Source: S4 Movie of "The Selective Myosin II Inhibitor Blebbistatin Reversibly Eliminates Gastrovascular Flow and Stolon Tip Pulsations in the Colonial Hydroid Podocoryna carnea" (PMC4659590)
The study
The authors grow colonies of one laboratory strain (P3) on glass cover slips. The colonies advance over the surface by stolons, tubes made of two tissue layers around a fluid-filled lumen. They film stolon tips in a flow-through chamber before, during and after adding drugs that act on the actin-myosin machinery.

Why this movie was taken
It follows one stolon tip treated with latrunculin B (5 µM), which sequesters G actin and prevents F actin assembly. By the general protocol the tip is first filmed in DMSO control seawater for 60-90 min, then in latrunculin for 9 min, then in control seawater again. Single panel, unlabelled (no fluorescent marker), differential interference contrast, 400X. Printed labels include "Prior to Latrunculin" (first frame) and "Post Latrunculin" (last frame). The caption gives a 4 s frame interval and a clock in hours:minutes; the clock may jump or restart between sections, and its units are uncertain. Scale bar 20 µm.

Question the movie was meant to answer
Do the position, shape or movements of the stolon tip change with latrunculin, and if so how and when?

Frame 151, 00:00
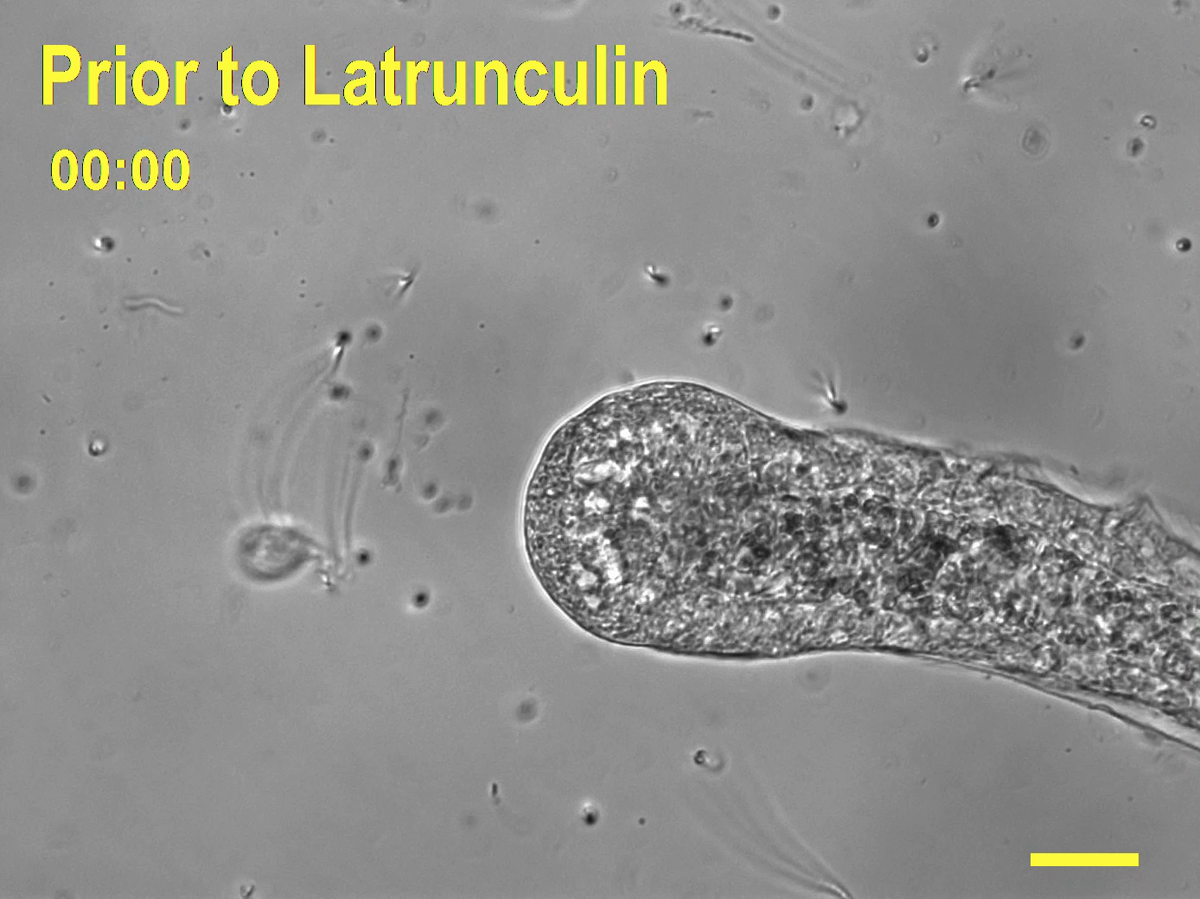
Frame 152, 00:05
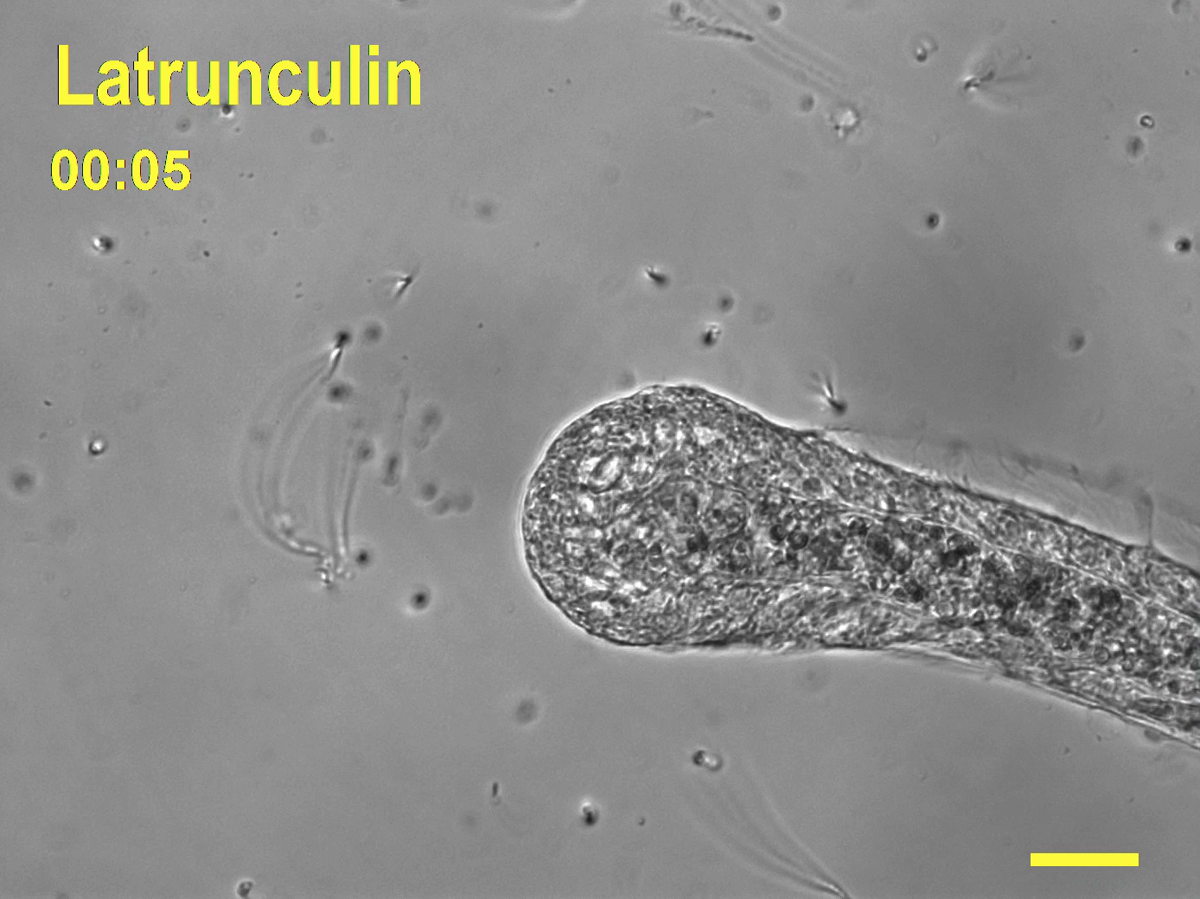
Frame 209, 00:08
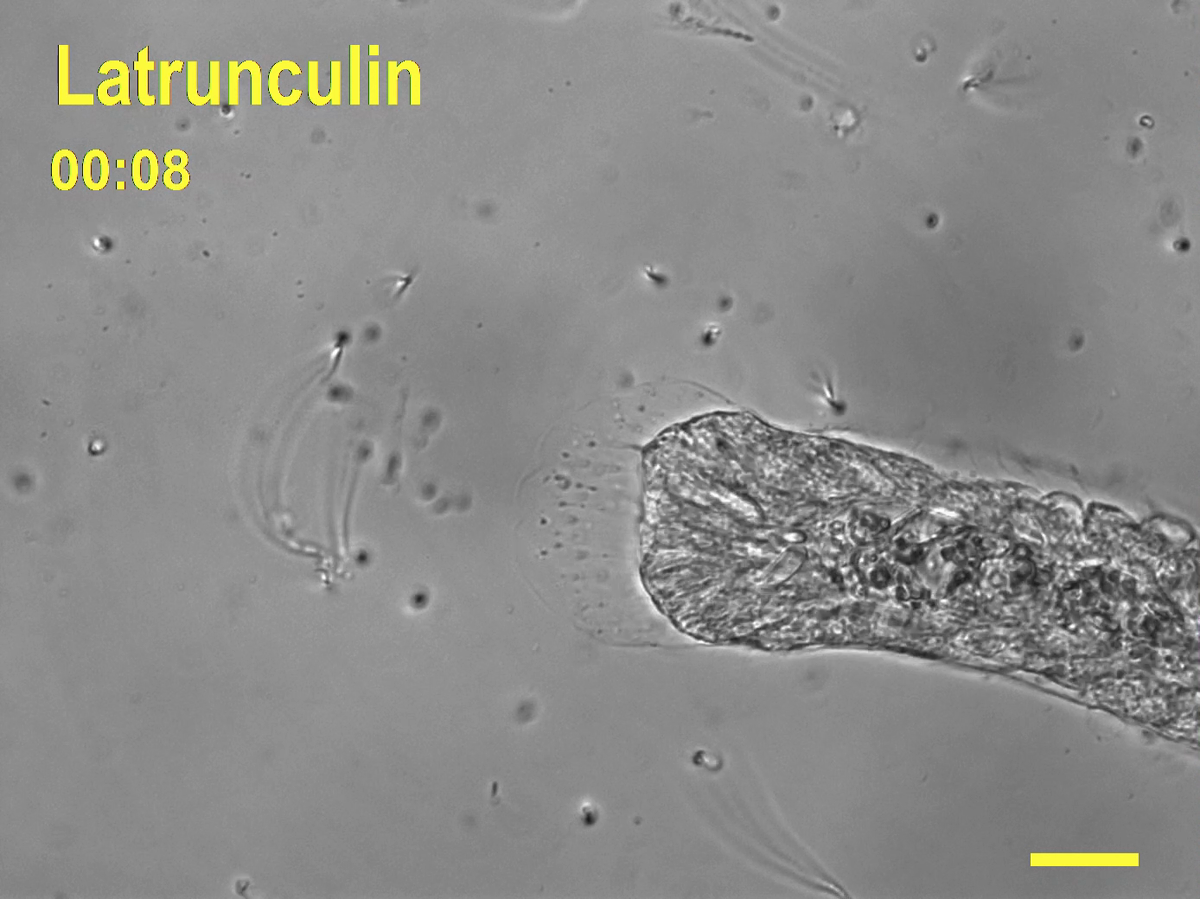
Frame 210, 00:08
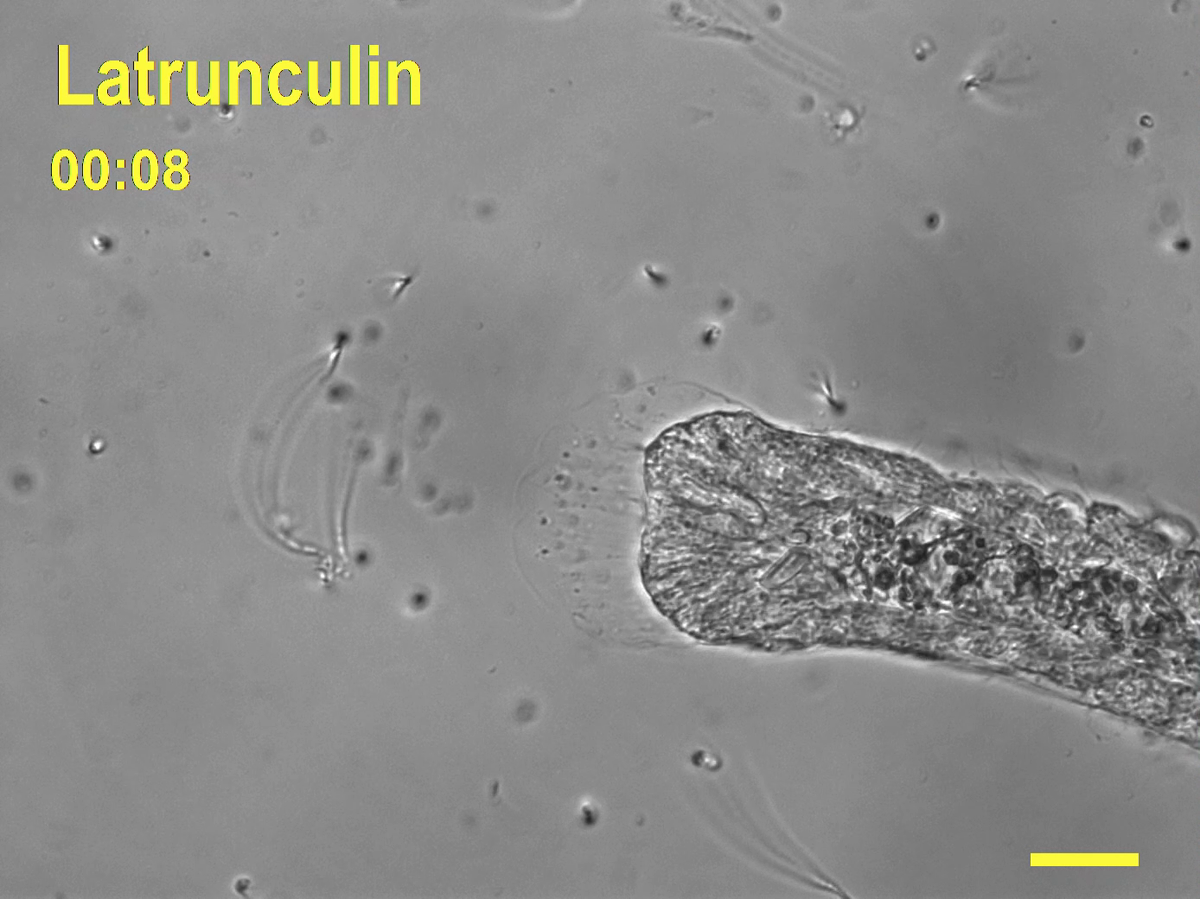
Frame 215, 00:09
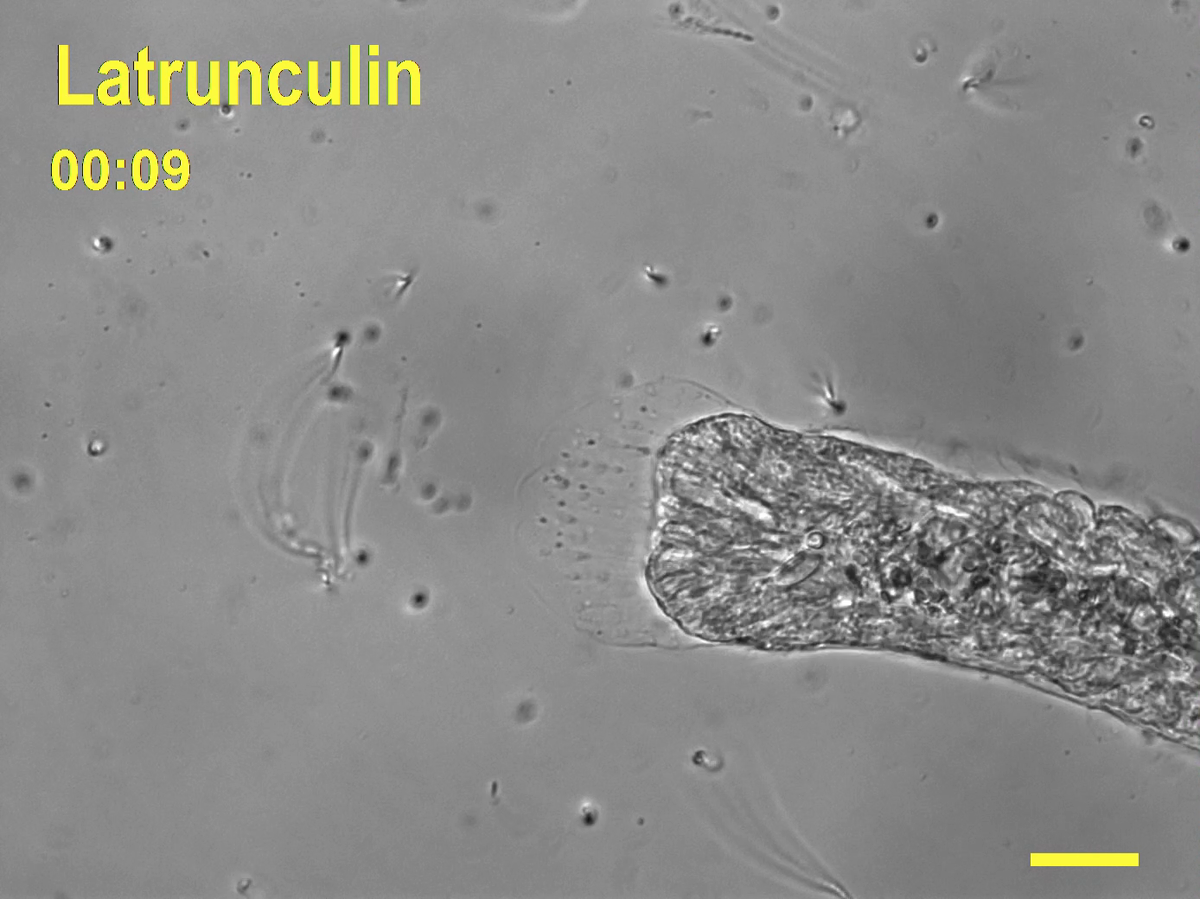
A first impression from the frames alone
The tissue leaves its casing on the convex side only, as expected of a curved tube under axial tension. Seen: at the end of the control and much more at the first latrunculin view, the ectoderm stands off the thin outer line on the outer side of the bend, while the opposite flank stays close to its boundary. The freed edge is nearly straight. As the tip shortens, the wall bulges and refills much of this gap. Inference: lumen deflation alone need not favour one side, but a cord pulled lengthwise inside a curved pipe moves toward the inside of the bend. The gap would then be a visual sign of lengthwise tension before the apex moves, released by shortening. The notes give the gap but not this geometric reading, which supports a pull from behind over simple loss of pressure. One-sided adhesion is an alternative.

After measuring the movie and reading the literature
Hydroid runner's shaft slides before its tip retreats
In one hydroid runner given latrunculin, living tissue stands off its casing mainly on the outer side of a bend, but that side also pulls away during normal pulsing, so the gap does not prove a lengthwise pull; separately, tissue in the shaft slid backward several times farther than the tip front in the same minute.

A Podocoryna stolon is a living tube inside a thin chitin sleeve. The first reader saw tissue leave the sleeve on the outer side of a bend and read this as lengthwise tension before the tip retracted. The claim needs stolons bent both ways, a tension test and a repeat with latrunculin. None can be done with these movies, and the one test of side that could be run came out against it.

The gap itself is real. At frame 152 the convex edge is nearly straight and 40.6 px (7.6 µm) inside its inflated control contour, while the concave gap is about 5-10 px. But at frame 151 a concave wedge of 15-20 px is also open, and in drug-free deflated phases the same convex wall withdraws 25-30 px and returns on inflation. Deflation with one wall held gives most of the asymmetry. The printed table agrees with an early halt of the lumen: in this replicate lumen oscillations stop at 1 min and tip pulsations at 6 min, the same order in 3 of 3 replicates. The gap refills in the mid and proximal shaft but not near the neck, so it is not simply released by shortening.

A separate result gives some support to a pull or recoil from behind. Over 72 s at the start of the drug view, 24 of 24 accepted shaft points slid 52-98 px toward the colony, while the tip front moved 17-34 px at 7 of 7 heights. No shaft point exceeded 24 px proximally in 6 control windows. Casing debris did not move. However, the apex was not simply still: just behind the front, convex cells moved 13 px, but core and concave cells moved 66 and 46 px, starting nearly as early as the shaft. Strong neck stretching is therefore a convex-flank feature: 44% there, 18% in the core and 4% on the concave flank. What is seen is unequal sliding; tension, wall holding and muscle or recoil as its source are inference. Axial fibres and rivets are known in this species.

The convex-only gap is seen in 0 of 3 other movies, and none tests latrunculin. So everything about the drug rests on one stolon.

The paper plots tip position and marks adhesions, not the gap or the sliding. The geometric idea is already published: cultured epithelia in curved tubes detach preferentially on the outer side, attributed to contraction. What remains is one weakly tested living case, with shaft sliding beyond the tip front as its firmer part. Curvature as the cause of the side is unproved.

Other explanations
1. Curved tube under axial tension sets the gap's side (first reader), about 22%. For: straight freed edge; curved casing (R about 758 px lower, 1305 px upper, fits to points read by eye); proximal sliding; precedent PMC6398478. Against: same side opens in drug-free deflation; concave wedge at 151; distal gap persists after shortening; S2 inner-side gap; one bend only.

2. Pressure loss in an evenly held tube, about 10%. For: lumen oscillations stop first. Against: unequal flanks, and it does not readily explain 10-18 µm of axial sliding.

3. Focus, tilt or edge-detection artefact, about 3%. For: sharpness falls from about 11 to 7 during the drug section. Against: gap visible in sharp frames 152-155, debris static, tracks return to their start. Tilt could still exaggerate one flank.

4. Active axial muscle against passive recoil as the source of the slide: cannot be separated here.

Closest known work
PMC6398478 (opened by passages), the nearest: cultured MDCK and J3B1A monolayers in curved alginate tubes detach more on the outer side of bends, attributed to contraction. Same geometric idea. Differs: mammalian culture, days, many tubes and straight controls; the bias can fade or invert.

PMC3743812 (opened by passages): this species; stolons suspended from perisarc, riveted to the surface, axial fibres to the tip, lumen closure possibly passive. Differs: anatomy, no drug.

PMC5316283 (opened by passages): anchoring structures of hydroid exoskeletons. Differs: histology only.

PMC4659590 (opened by passages): source; retraction and order of lumen and tip arrest, not the gap.

Left as new: in one living stolon, drug-deepened convex stand-off and shaft sliding beyond the tip front.

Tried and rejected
Dropped from the first draft: 'still-anchored apex'. It rested on one convex track; core and concave cells near the apex move 66 and 46 px. Also corrected: the replicate number of S4. A featureless background control drifted and was replaced by static debris and forward-backward tracks. Edge positions frozen on debris after frame 302 are not used distally, so the post-drug distal gap is not interpreted. Tip-edge values at frame 200 are unreliable (one row jumps). Gaps in S1-S3 were read from images, not segmented, and S2's bend is weak. In the best_explanation field, the stretch comparison should be read simply as 44% convex, 18% core, 4% concave.

